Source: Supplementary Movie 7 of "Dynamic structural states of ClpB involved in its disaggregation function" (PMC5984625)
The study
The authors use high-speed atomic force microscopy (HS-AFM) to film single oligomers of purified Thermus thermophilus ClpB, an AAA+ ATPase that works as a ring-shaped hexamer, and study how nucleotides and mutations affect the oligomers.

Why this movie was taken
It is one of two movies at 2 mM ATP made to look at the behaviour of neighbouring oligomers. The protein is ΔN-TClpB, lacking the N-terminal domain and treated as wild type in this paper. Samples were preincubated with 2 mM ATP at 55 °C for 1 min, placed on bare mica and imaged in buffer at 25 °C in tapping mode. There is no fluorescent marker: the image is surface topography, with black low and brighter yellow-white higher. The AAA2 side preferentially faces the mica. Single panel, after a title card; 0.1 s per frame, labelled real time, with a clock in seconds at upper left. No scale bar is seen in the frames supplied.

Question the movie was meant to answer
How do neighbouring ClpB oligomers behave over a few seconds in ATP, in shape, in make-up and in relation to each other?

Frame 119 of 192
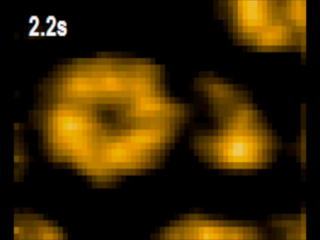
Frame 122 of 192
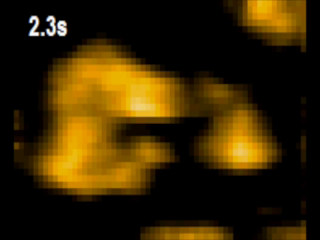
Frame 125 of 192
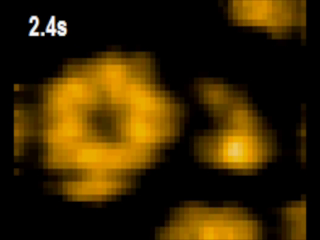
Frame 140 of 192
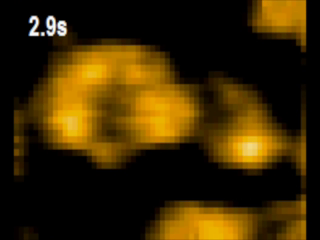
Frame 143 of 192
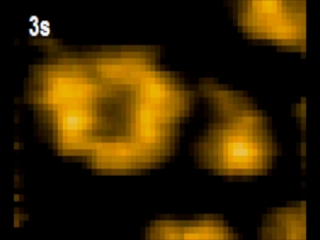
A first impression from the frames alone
One failed interface reseals; two weak sites around one block precede release. Seen: the openings at 0.2 s and 2.3 s each had one cleft and closed by the next scan, whereas the ring was low at the upper junction of the segment in three scans (3.1-3.3 s), with weakening at the lower junction at 3.1 and 3.3 s, before it split at 3.4 s. Inference: a ring weak at one place stays tethered and redocks, while one weak at two places can free the block between. Other work describes ClpB rings with two seams, so such a state might be an exchange intermediate. There are only three events in one ring.

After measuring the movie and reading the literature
Two weak seams do not predict ring breakup
A ClpB ring looks weak at two places just before it splits, but the same ring showed the same two weak places and healed once before, so with a single split on film two weak places are a reversible state and not a shown trigger for losing subunits.

ClpB works as a ring of six subunits. In this movie one ring flickers for about three seconds and then splits, one arc ending beside a neighbouring oligomer. The proposal was that a ring weak at one place heals, while weakness at two places frees the arc between. The test this needs, many splits compared, cannot be run: there is one.

Each scan is repeated for three frames, giving 47 independent images. I counted dips in rim brightness, varying the assumed ring centre nine ways. The quiet ring mostly gives none, and the visible break at 0.2 s is found every time. The reported low sites are real at 3.1 s and 3.3 s; at 3.2 s only the upper one is secure.

The contrast with earlier events does not hold. At 2.5 s, a scan the first reader did not list, there are two dips at nearly the same places (0.54 and 0.62 of the median), and by 2.7-2.8 s the ring is whole. So 1 of 2 clear two-site spells led directly to the split. The weakest connection at 2.5 s, 210, lies within the 170-235 of the three pre-split scans. The 2.3 s cleft has a second shallow dip and an unusually sharp edge along the scan rows, suggesting movement during the scan.

Movie 5 shows a two-site ring at 5.7-5.8 s that is whole at 6.0 s. Across Movies 4, 5 and 8, a dip-free scan follows within five scans for 54 of 103 scans with two or more dips, and for 170 of 284 with one. That small difference leans towards the first reader, as do the longer final spell and the lack of release after 2 of 2 clear one-site openings. But scans are not independent, open rings are mixed in, and no arc was seen to leave in the sheets viewed from Movies 4 and 5.

The likeliest account is ordinary for this protein. The authors describe a 'twisted-half-spiral', two three-subunit halves with two seams, say its seams break transiently and each half moves as a unit, and cite this movie for disassembly into two parts. Two seams often appear at opposite sites. A modelling paper describes the same form, and a related ATPase has a two-seam ring. An arc leaving a closed ring must break at both ends, so two low sites near a split are expected.

Seen: dips, healing, one split. Inferred: that the dips are those seams. Untested: what causes release, and whether a long-lived two-seam state is likelier to lose a half-ring than a brief one.

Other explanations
1. Two-site weakness is a true release intermediate (first reader): about 12%. For: 3.1-3.3 s precede 3.4 s; 0 of 2 clear one-site openings released; two-dip scans heal slightly less often. Against: the same state healed after 2.5 s, and heals in Movies 4 and 5; one release only.
2. Scan distortion or tip pushing makes some low sites: about 10% as the main account, likelier for the 2.3 s cleft alone (row-wise edge 257). Against: dips are robust to centring, and a two-site ring persists over consecutive Movie 5 scans. The authors argue tip and surface effects are negligible, from ATP dependence, not from this event. Not tested: no scan-direction or force control.
3. The neighbour pulls the segment off: about 3%, not excluded. For: the gap fills at 2.3, 2.5, 2.9 and 3.2 s (95, 135, 100, 80) and the segment ends beside the neighbour. Against: no bridge at 3.3 s, the scan before the split.

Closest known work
Nearest: PMC5984625 (source, opened): same protein and movie, two-seam rings, transient seam breaks, disassembly into two parts; it gives no seam count before release. Left as new: only the untested rule that two sites predict release, which 1 of 2 clear spells contradicts.
PMC8376356 (opened, passages): models of these HS-AFM images; half-spiral resembles a dimer of trimers with an additional seam at the opposite end; no release counts in the passages read.
PMC6987120 (opened, passages): RavA, another AAA+ ATPase, has a C2 closed ring with two opposite nucleotide-free seams; static cryo-EM.
PMC5684232 (search result only, not opened): HS-AFM of two-step disassembly of a proteasome alpha7 double ring; different system.

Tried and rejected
First fixed-annulus centring gave unstable dips, so dips were recounted over 9 centres. The first run on Movies 4, 5 and 8 used a wrong centre and counted the black border in Movie 5 as dips; discarded and redone. Brightness is a colour-map sum, not calibrated height. Tallies do not separate open rings from two-seam rings, and scans within a spell are not independent. Those movies were decoded at every second file frame and reduced to changed images (356, 244 and 200). Movies 2 and 3 were viewed only. Literature searches found no paper testing seam number against release. Not run: scoring many splits; nucleotide or mutant comparison (Movie 9 not opened).

